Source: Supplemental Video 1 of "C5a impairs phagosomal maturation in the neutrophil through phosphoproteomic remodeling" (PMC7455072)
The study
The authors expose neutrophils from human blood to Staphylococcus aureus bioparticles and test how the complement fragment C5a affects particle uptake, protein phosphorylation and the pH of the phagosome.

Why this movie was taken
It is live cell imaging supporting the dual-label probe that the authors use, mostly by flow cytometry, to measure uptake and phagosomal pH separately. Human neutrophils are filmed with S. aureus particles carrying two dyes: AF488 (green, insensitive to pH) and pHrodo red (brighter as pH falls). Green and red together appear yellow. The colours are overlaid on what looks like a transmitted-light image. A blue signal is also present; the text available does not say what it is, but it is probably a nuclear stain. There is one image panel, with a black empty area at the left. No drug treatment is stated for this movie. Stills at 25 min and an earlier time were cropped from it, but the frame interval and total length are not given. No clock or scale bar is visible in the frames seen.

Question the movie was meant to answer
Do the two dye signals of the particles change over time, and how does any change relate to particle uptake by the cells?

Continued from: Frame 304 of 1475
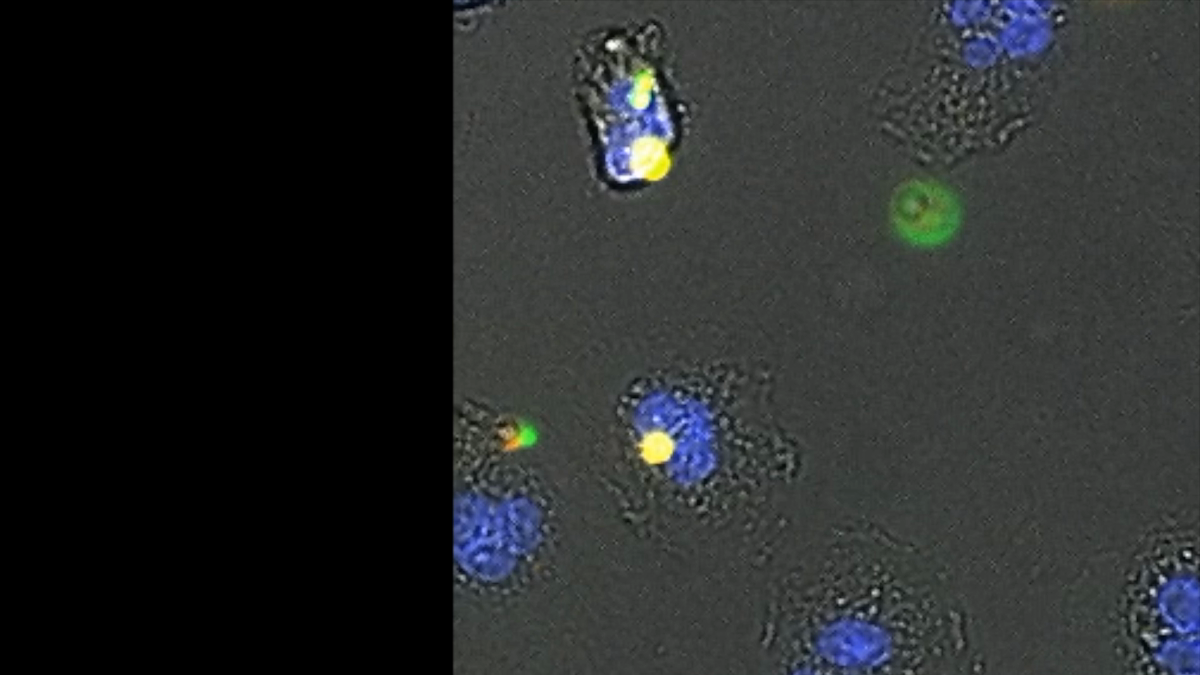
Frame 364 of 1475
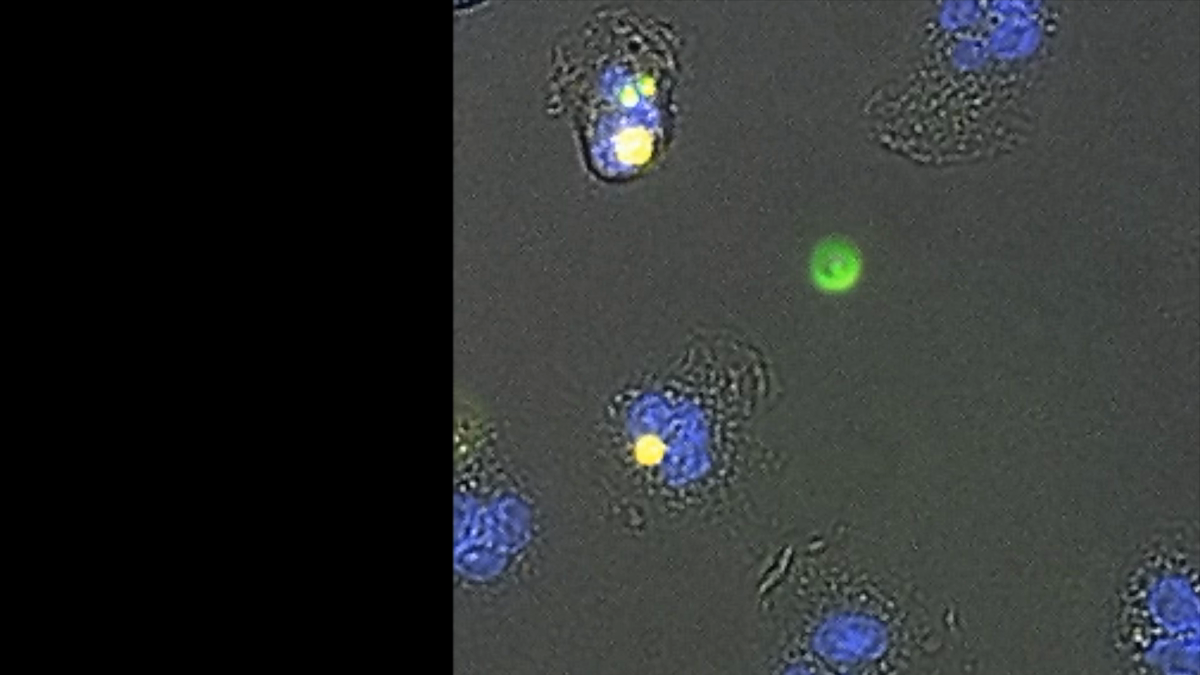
The upper neutrophil is polarising. Over two exposures it pushes a broad, ridged granular lamella out from one end, while its nuclear lobes and larger phagosome stay in the compact opposite end, as expected from actin assembly at a front and myosin contraction at a rear. The larger cargo shifts from the flank inward over the nucleus and keeps strong pHrodo and AF488 in near-equal balance, which strengthens the case for internalization. The smaller cargo resolves into two spots, so it is probably at least two particles, both still less pHrodo-rich than the large one.

The central cell withdraws its side protrusion, raises a sharp fold, then spreads a ridged lamella there, probably a ruffle that flattened. Its cargo holds the same dye balance, consistent with a phagosome near a steady pH, though near-saturated signal limits this.

The free particle drifts away from the upper-edge cell without capture, and its pHrodo spot again comes and goes with motion. The left particle fades out of focus toward the image edge, so its capture remains unproven.

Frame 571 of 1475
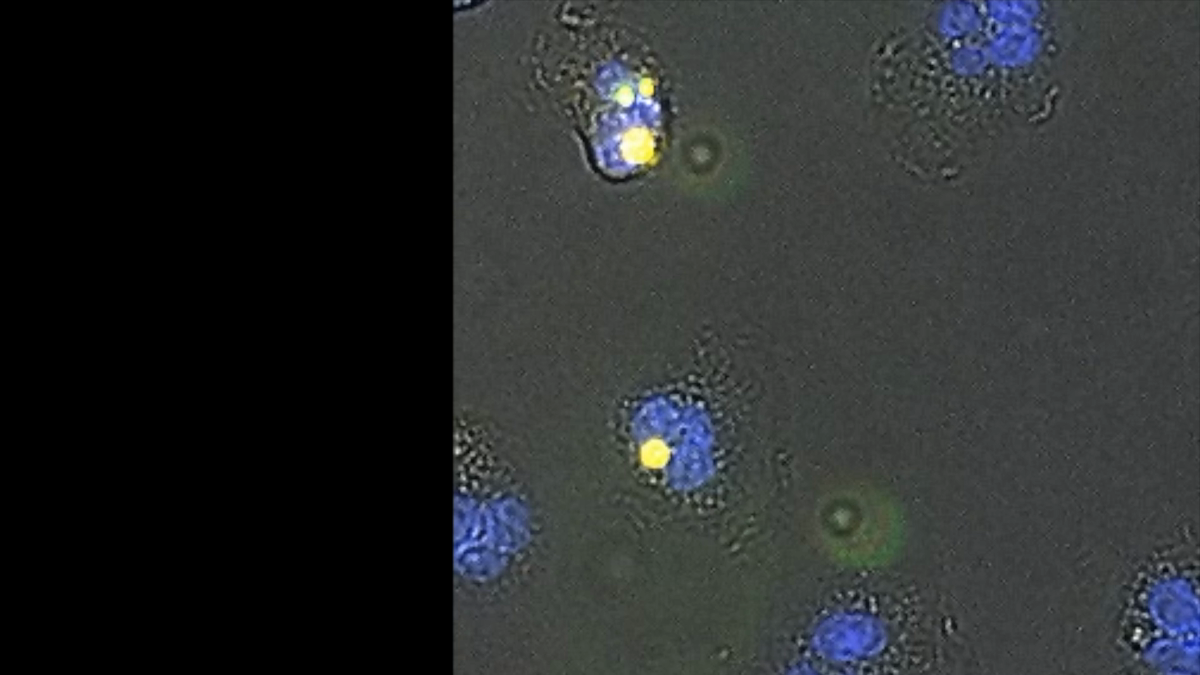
The neutrophils are holding the cargo they took up earlier and capturing nothing new. In the upper cell, the large cargo stays strong in both dyes against the nucleus, as expected of a sealed phagosome near a steady acidic pH, though near-saturation could hide a further fall. The right-hand small spot gains pHrodo, from just under 0.9 of AF488 to parity, while its neighbour rises only slightly and stays richer in AF488, so these two phagosomes are probably acidifying at different rates.

A free AF488 particle reaches this cell's flank, casts a defocused haze over its body, then one, probably the same, appears on the other side and leaves. It likely passed above the cell without firm binding. The particle at the left cell's margin has also gone, so it was not captured. Another defocused particle drifts from the upper-edge cell to the upper cell's opposite flank by the end.

The upper cell keeps its compact rear while its front thins, without net travel: polarised but not migrating. The central cell folds its lamella into a ruffle, then flattens, and its cargo keeps the same dye balance.

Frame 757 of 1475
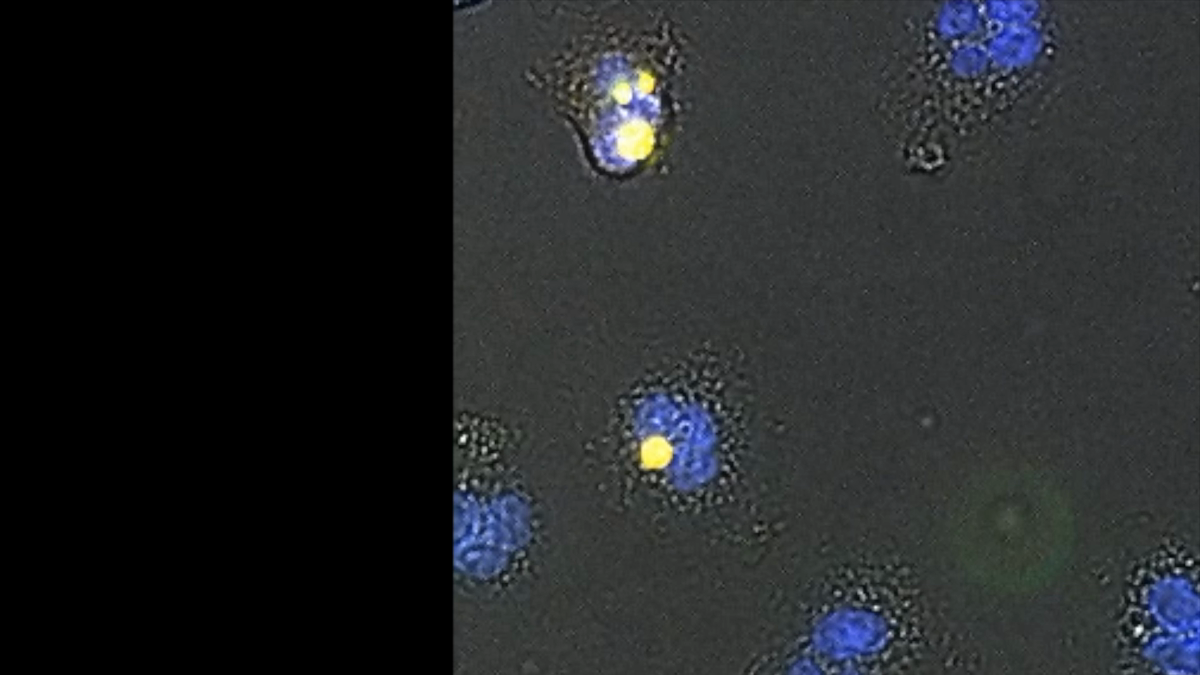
The upper neutrophil holds three phagosomes whose dye balance is now close to level. The left small cargo rises slightly, from about 0.92 to 0.97 of AF488, approaching its right-hand neighbour, which was already at parity; most of their pHrodo gain came earlier. The left cargo also broadens by nearly half, proportionally more than the large one, so it may be swelling, loosening or spreading dye, although a focus change could contribute. The large cargo and the central cell's cargo stay bright and fixed beside the nuclei without a further gain, as expected if proton pumping and proton loss now balance.

A free particle touches the upper cell's compact rear, then a particle, probably the same one, lies just off the rear at the next exposure and moves progressively away. Contact alone was not enough for capture; receptor engagement may have been too weak or brief. Its separated dyes fit motion.

The upper-edge neutrophil narrows its broad lamella and gathers the tip into a persistent ruffled knot, sometimes ring-like. It holds no visible particle, so this is probably actin-driven ruffling, possibly macropinocytic, rather than phagocytosis.

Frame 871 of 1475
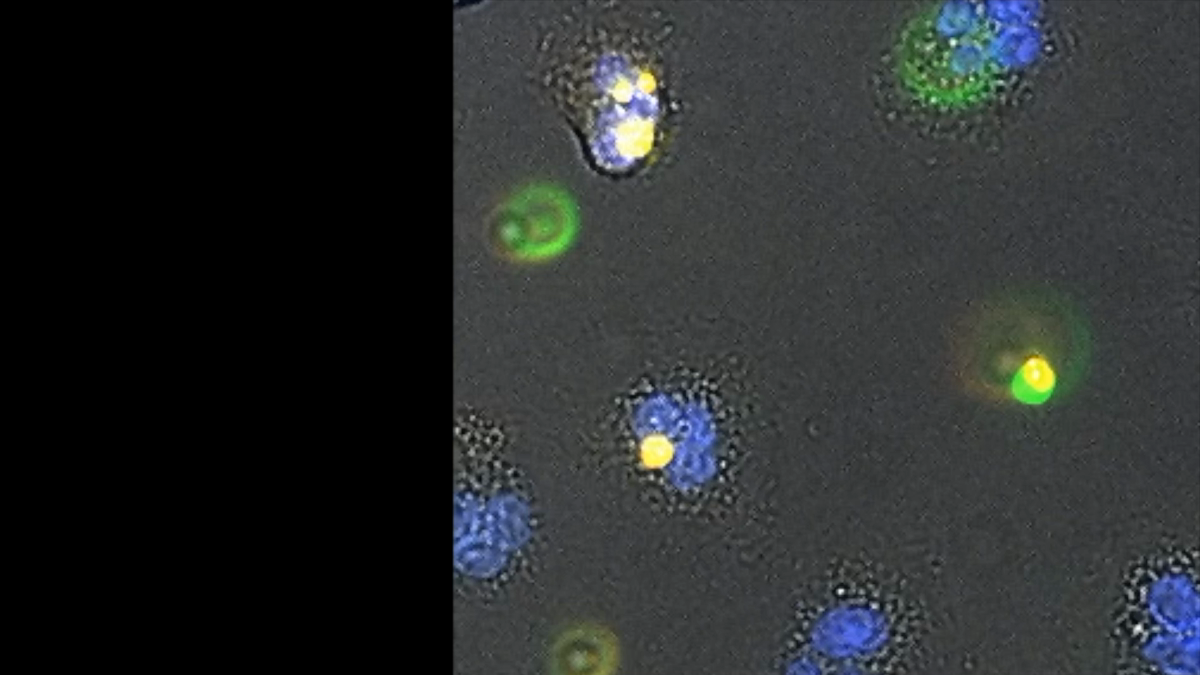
The neutrophils are meeting more free particles, but they have not clearly captured one. One sharp particle appears near the right-hand lower cell and drifts away over successive exposures, carrying strong pHrodo as well as AF488 although no cell surrounds it. It is probably a large clump whose weak neutral-pH pHrodo glow saturates the overlay. Dual signal alone therefore does not report acidification; a gain within one held cargo is better evidence, and even that is weaker when focus changes.

The upper-edge neutrophil spreads a ridged lamella around its ruffled knot, narrows it, then pulls both into a rounded granular margin, probably by actomyosin contraction. An AF488 particle lies at its flank just before this, then a defocused AF488 haze covers the opposite side. They may be the same particle passing above, so neither uptake nor a triggered retraction is shown.

The established cargoes stay beside their nuclei with no clear pHrodo change, consistent with stable retention.

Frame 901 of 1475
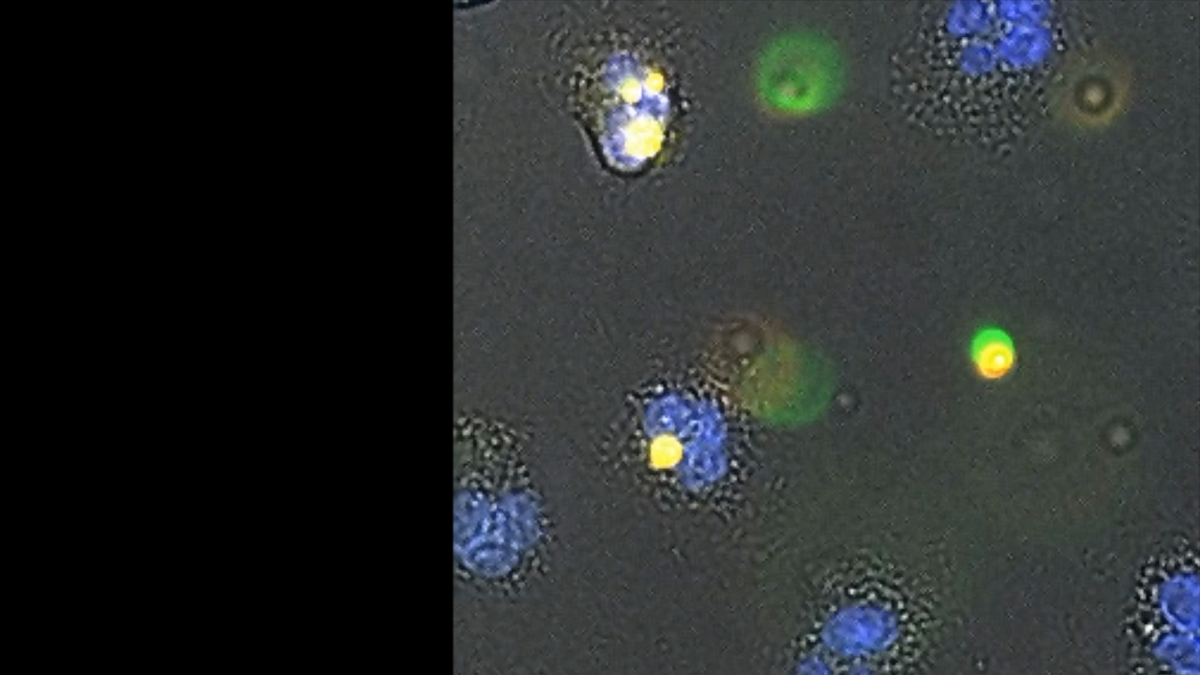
The neutrophils keep their established cargo but capture nothing new in this single step. The upper-edge neutrophil has lost the defocused AF488 haze over its body, while its granular margin stays spread and holds no particle signal. That haze therefore probably came from a particle passing above or loosely touching the cell, not from uptake, which would have left a held spot. Defocused particles now lie on either side of this cell, and either could be the one that left.

Another blurred particle overlaps the central neutrophil's margin. Its pHrodo and AF488 images are separated and the cell raises no visible cup, so it is probably drifting above rather than bound.

The sharp free particle has reversed the direction of its dye offset, which fits motion between captures better than a fixed optical misalignment; meanwhile it keeps the net leftward drift of earlier exposures, so flow may carry it. By contrast, the cargoes in the upper and central cells stay registered beside their nuclei with no clear pHrodo gain, consistent with sealed phagosomes near a steady pH. The cells shift together slightly, so this is stage drift, not migration.

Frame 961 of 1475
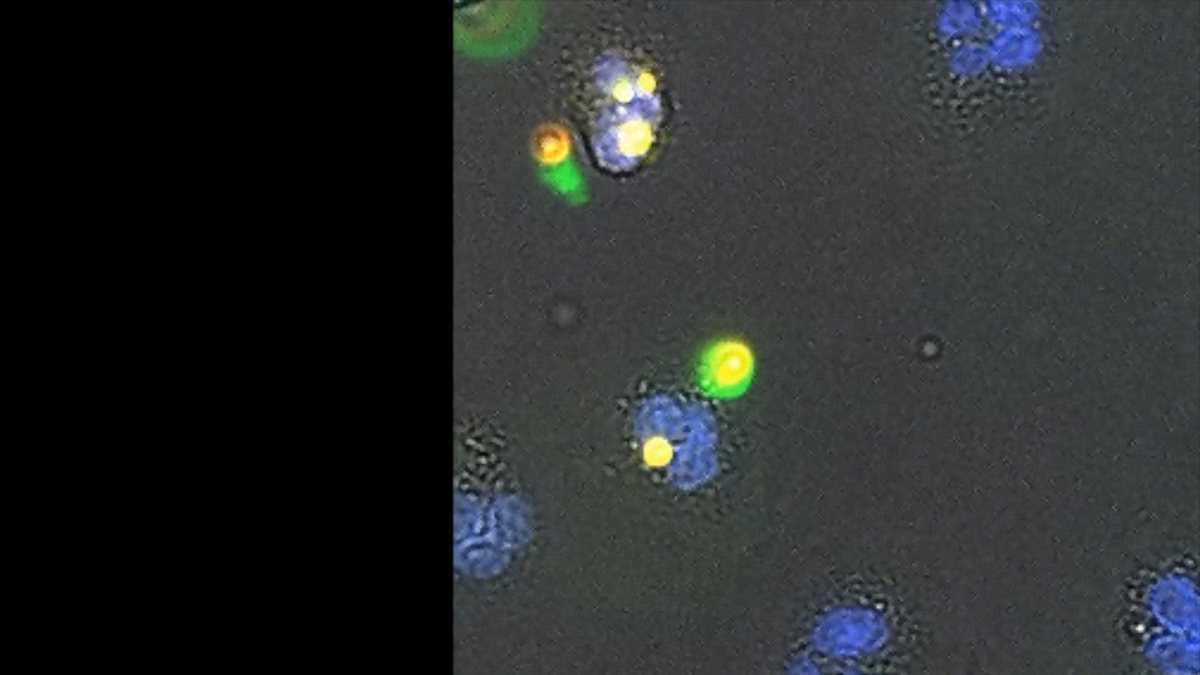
The medium is probably carrying particles past the neutrophils, so meetings here depend on transport as well as on the cells. Over two exposures several unbound particles shift the same general way, which suggests convection. The blurred particle over the central cell leaves, probably becoming the sharp one that next reaches the upper cell's flank, so it was not bound. A defocused AF488 particle crosses the upper cell's front and moves on, leaving no held spot.

The bright free particle, if the same one, approaches and now touches or overlaps the central cell's margin. No phagocytic cup is visible, so this is possible contact, not uptake. Its dyes nearly coincided in the exposure before while it was still free, so a single registered image does not show that a cell holds a particle.

The upper cell's granular front narrows, probably by contraction, though slight defocus also thins all margins. Its three cargoes and the central one stay beside their nuclei without clear pHrodo gain, consistent with continued retention.

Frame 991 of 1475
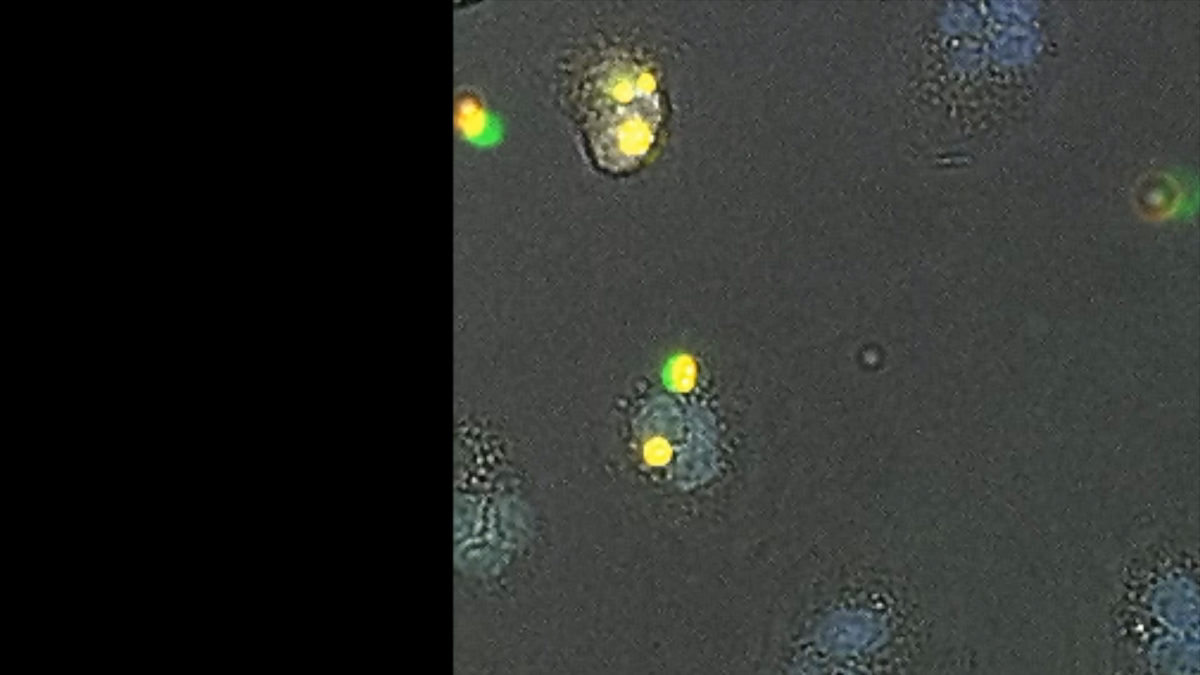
The neutrophils keep their established cargo while one particle stays close to the central cell in this single step. It now sits sharply focused at the cell margin, nearer the midline, as though it settled or slid along the edge, if it is the same particle. Its pHrodo and AF488 images are still offset and no cup surrounds it, so it is probably loosely attached or just touching, and uptake is not shown. The particle beside the upper cell's rear has gone, probably to the nearby image edge, making this another contact without capture.

The probable nuclear stain falls abruptly in every neutrophil, although lobed nuclear outlines persist in several. A simultaneous drop suggests a change in illumination or display, rather than nuclear breakdown or NET release. It also explains why the upper cell's left small cargo turns from whitish to yellow, so this is not acidification. The upper-edge neutrophil's granular margin reaches further out, consistent with renewed lamellar spreading.

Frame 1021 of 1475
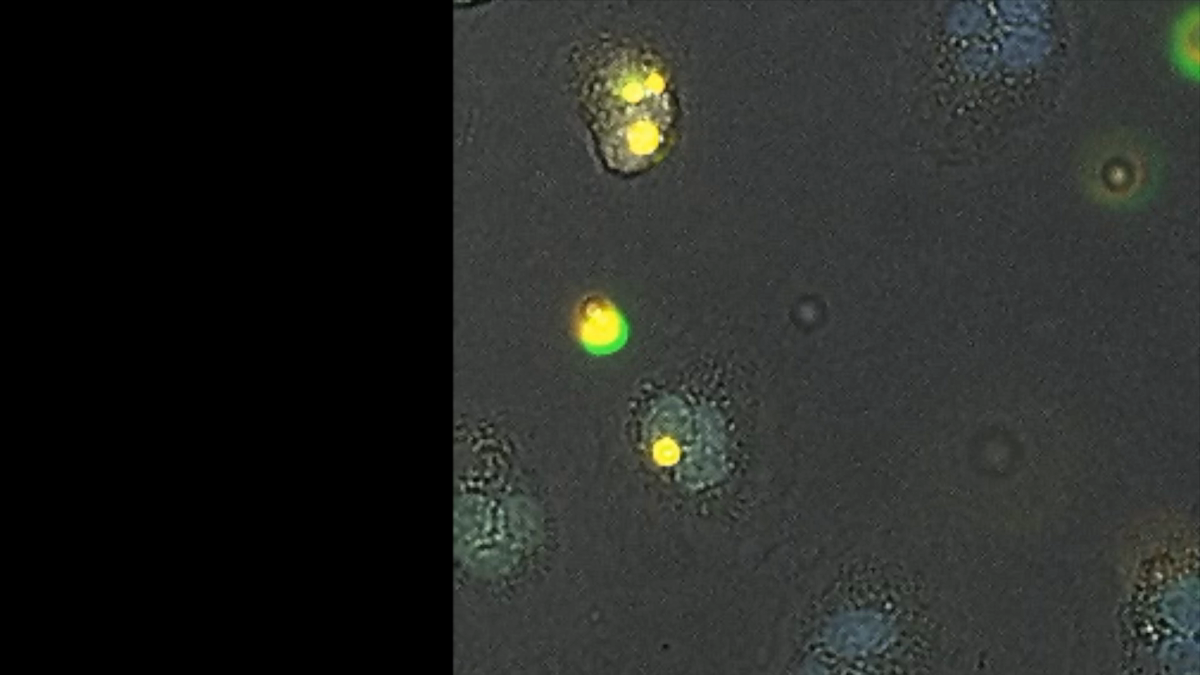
The neutrophils keep their established cargo but do not hold the particle that was at the central cell's margin. If the sharp particle now free between the central and upper cells is the same one, it was swept off the surface, so the contact was too weak or brief to trigger engulfment, and the loose attachment I suggested at frame 991 was at most transient. An unlabelled body and a defocused particle moved in roughly the same direction, which supports convection. The free particle's AF488, pHrodo and transmitted-light images trail along that path, as expected for sequential captures of a moving object, so its strong pHrodo overlap does not report acidification.

The central cell shows a broader, finely granular margin over the contact site, probably lamellar extension without a phagocytic cup, though a focus change may contribute. Its cargo and the upper cell's three stay registered inside them without clear pHrodo gain, consistent with sealed, steady phagosomes. A pHrodo-tinted haze over the right-hand lower cell's margin is probably a particle out of focus above it, so uptake there is unproven.

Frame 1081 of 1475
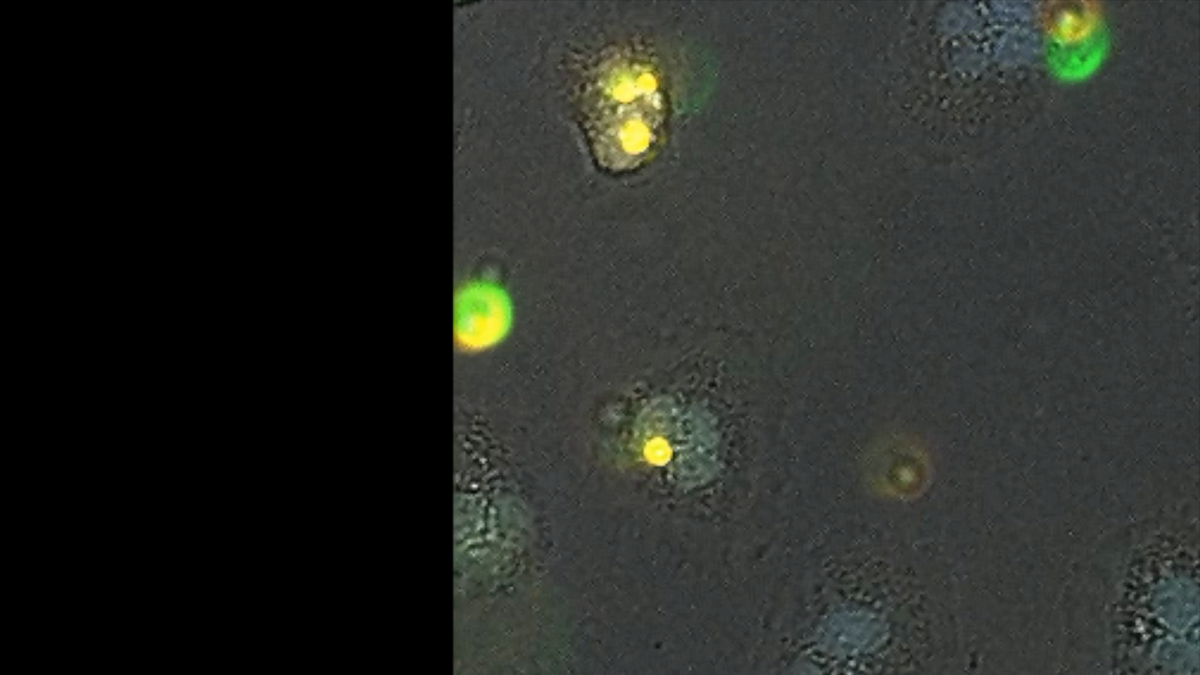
The neutrophils keep their established cargo while the medium carries new particles across them, over two further exposures. The haze over the right-hand lower cell has gone without leaving a held spot, so it was not uptake. The bright free particle drifts to the image edge, and another particle crosses from the opposite edge to overlap the upper-edge cell's margin. This shared direction strengthens the convection reading. That particle's pHrodo and AF488 images are widely separated and no cup is visible, so it is still moving, not captured.

A faint haze lies first along one margin of the central cell, then beside a small body on the opposite side. It may be a single particle passing over, but attachment cannot be excluded. The defocused AF488 haze at the upper cell's flank is equally unproven.

The upper cell's three cargoes and the central one stay registered inside their cells, again without a clear pHrodo gain. The left small cargo looks slightly warmer and elongated, but this single change is too small to count as acidification.

